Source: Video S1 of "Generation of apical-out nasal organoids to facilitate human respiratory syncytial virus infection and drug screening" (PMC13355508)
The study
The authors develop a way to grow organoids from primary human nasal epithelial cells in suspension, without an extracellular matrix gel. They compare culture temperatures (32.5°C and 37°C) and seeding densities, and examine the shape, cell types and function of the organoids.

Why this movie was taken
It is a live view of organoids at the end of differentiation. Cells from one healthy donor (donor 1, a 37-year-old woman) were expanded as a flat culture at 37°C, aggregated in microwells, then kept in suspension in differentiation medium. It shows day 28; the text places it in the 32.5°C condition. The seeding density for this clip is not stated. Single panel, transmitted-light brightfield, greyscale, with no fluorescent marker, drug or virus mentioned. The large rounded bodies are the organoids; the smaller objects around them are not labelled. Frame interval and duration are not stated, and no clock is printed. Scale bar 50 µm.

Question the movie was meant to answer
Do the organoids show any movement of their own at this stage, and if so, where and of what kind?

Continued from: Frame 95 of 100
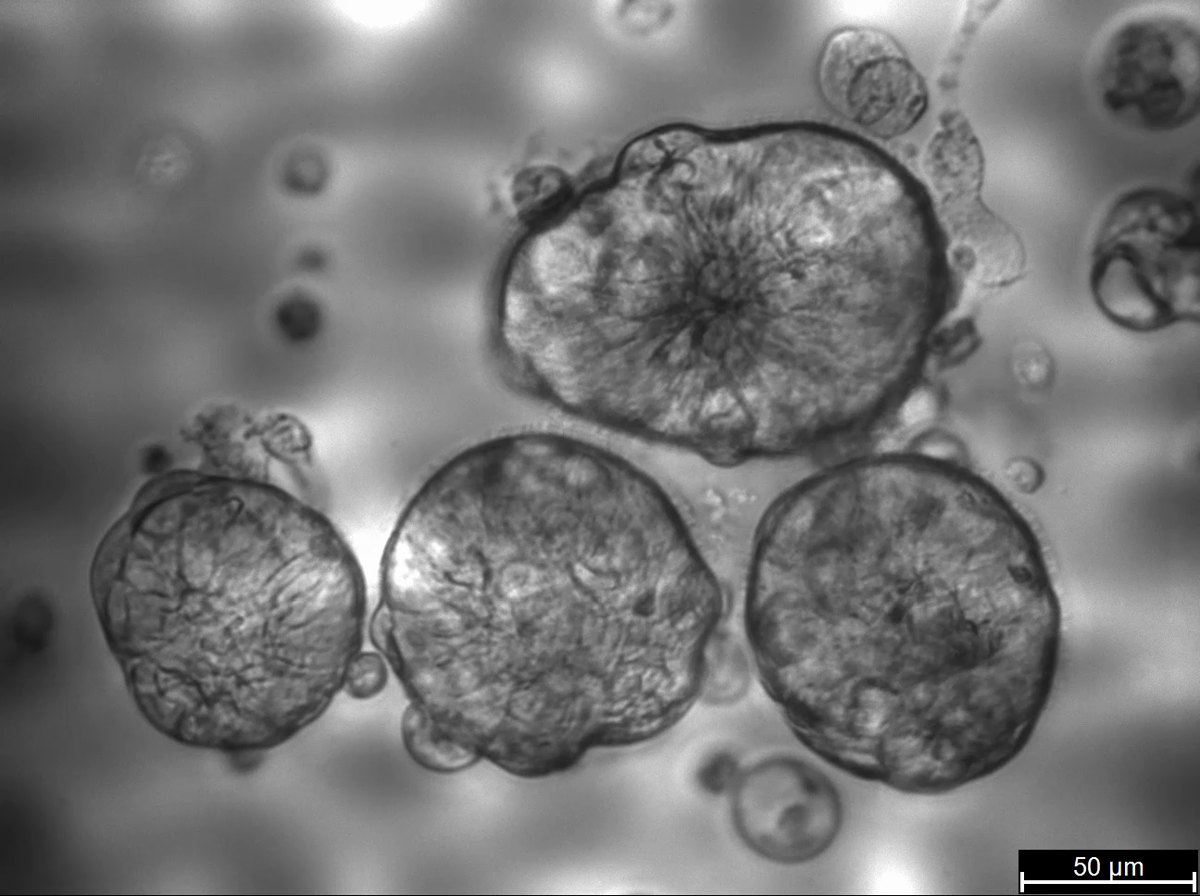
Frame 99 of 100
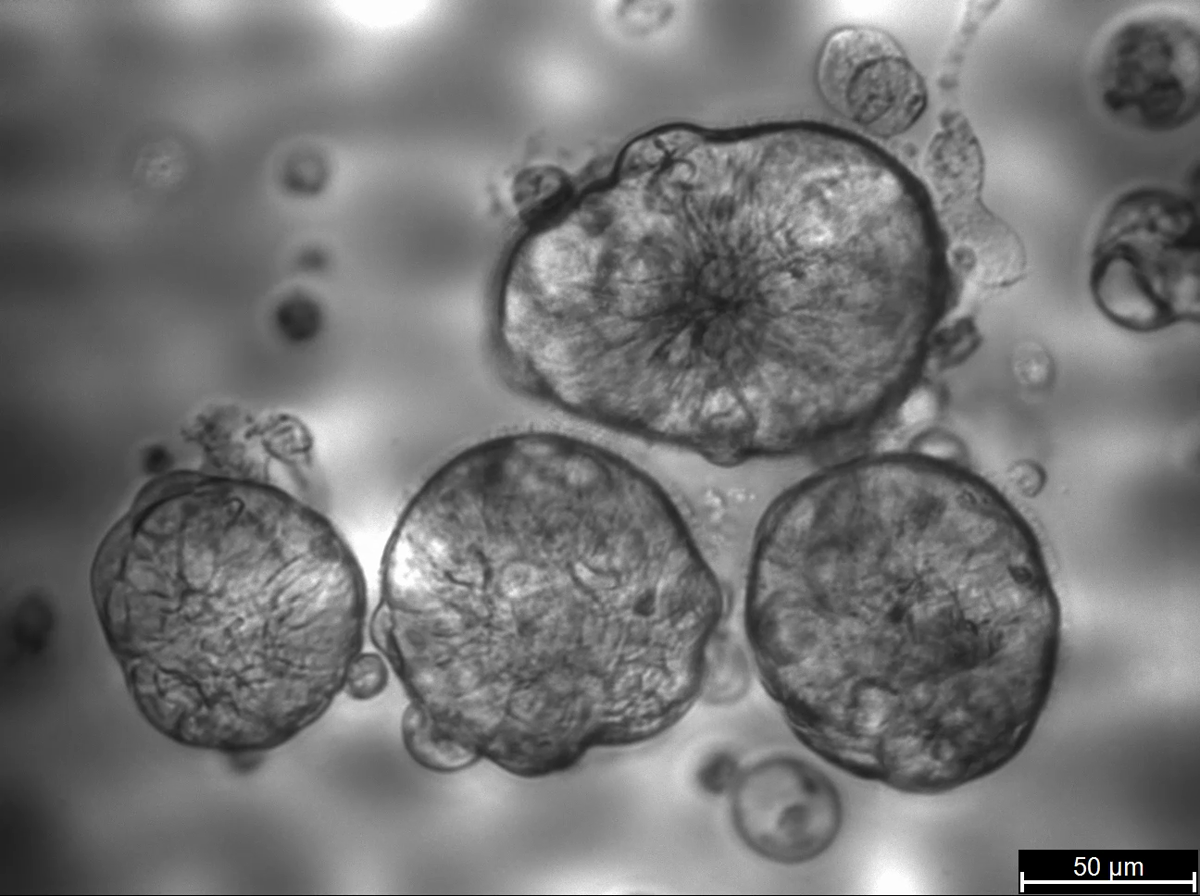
The organoids end the clip with their cilia still beating and their bodies at rest. Even across these few frames, the fringe on the flank of the middle organoid takes a clearly different shape in each new picture, above an unchanged border, and the fringes of the right-hand and largest organoids are active as well. The movement is therefore local, at the outward apical surface, and does not become spinning, swimming or contraction. Individual strokes cannot be timed at this sampling.

The small body beside the right-hand organoid moves by about 0.6 µm per picture, the same restless jerking as before. The granular material in the gap shifts by only a few tenths of a micrometre, as expected for its slow circulation over so short a time.

The distant particle moves about 1.3 µm, at the pace of the earlier intervals, so there is no sign that flow has quickened. Its even drift could come from the summed output of ciliated surfaces, or from slow convection.

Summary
These organoids are compact, matrix-free balls of nasal epithelium, about 75 to 130 µm across. Nasal epithelium normally works by multiciliated cells beating dynein-driven cilia on the apical face to move mucus. Here motile cilia line parts of the outer surface and beat throughout the clip, so these organoids are at least partly apical-out. Similar matrix-free bronchial aggregates also carry outward beating cilia, around a cell-dense core [PMC9089294].

From frame 1 to frame 99 the epithelia stayed mechanically stable: none turned by more than about one degree, shifted by more than about 1.5 µm, or contracted. The fringe kept changing above a still border, about three to five times more strongly than open medium. Beside it, small cell bodies jerked back and forth by about 0.3 to 1 µm between pictures. Granular material in the gap between three organoids slowly circulated: grains beside the right-hand organoid moved about 6 to 7 µm toward the largest, and grains beside the middle one a few micrometres the other way. A particle well away drifted about 28 µm in one direction, at a steady 0.3 µm per frame. Real times are unknown, and the 100 frames hold only about 50 distinct pictures.

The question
Yes, the organoids show movement of their own: ciliary beating at the outward-facing surface, not movement of whole organoids. It is clearest over the top and flanks of the middle organoid, and also present on the right-hand and largest ones. The left-hand organoid flickers mainly on the side facing its neighbour, so its own cilia are less certain. The fringe is rhythmic. On the middle organoid's flanks its pattern nearly returns every second picture, while on part of the right-hand one it returns about every three to four; open medium, a hollow sphere and the largest organoid's dense centre show no such rhythm. Because sampling is coarse, these are apparent rhythms, not true beat frequencies, but their difference suggests that cilia in different places do not beat at one common rate. Stroke direction and coordination are not resolved.

Jerking of nearby bodies and circulation in the gap are probably caused by the cilia. The distant drift could be ciliary flow or convection. Bright patches over the organoid bodies also shimmer, which could be cilia on faces above or below focus or in hidden spaces, so beating inside is neither shown nor ruled out.

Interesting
1. Cilia beat, yet no organoid spins. Healthy nasal spheroids from brushings also included smaller ones that beat without rotating [PMC5364668]. Here strokes may be poorly aligned between patches, or contact with the dish and debris may hold the organoids. The lack of rotation is certain, the cause a guess. High-speed video with tracer beads, acetylated tubulin and basal-foot staining, and lifting the organoids off the dish would separate these.

2. Cells in the largest organoid converge on a dense centre without an open lumen, and the centre does not flicker. Basal ends may meet there, or a collapsed lumen or dead cells may fill it. I am fairly sure of the pattern, unsure of its meaning. Confocal sections stained for ZO-1, integrin β4, KRT5 and cleaved caspase-3 would tell.

3. Material in the gap moves in opposite directions on its two sides, which uniform convection would not give. Ciliated surfaces facing each other probably stir it. I am confident of the movement, less so of its cause. Blocking dynein with ciliobrevin, or organoids from a donor with immotile cilia, should stop it if cilia drive it.

4. Clear, rounded swellings bulge from some margins, and a hollow-looking sphere lies near the right-hand organoid. They could be fluid-filled cysts made by ion transport, or blebs of dying cells. Confidence is low. Viability dyes, and swelling assays with forskolin and a CFTR inhibitor, would distinguish them.

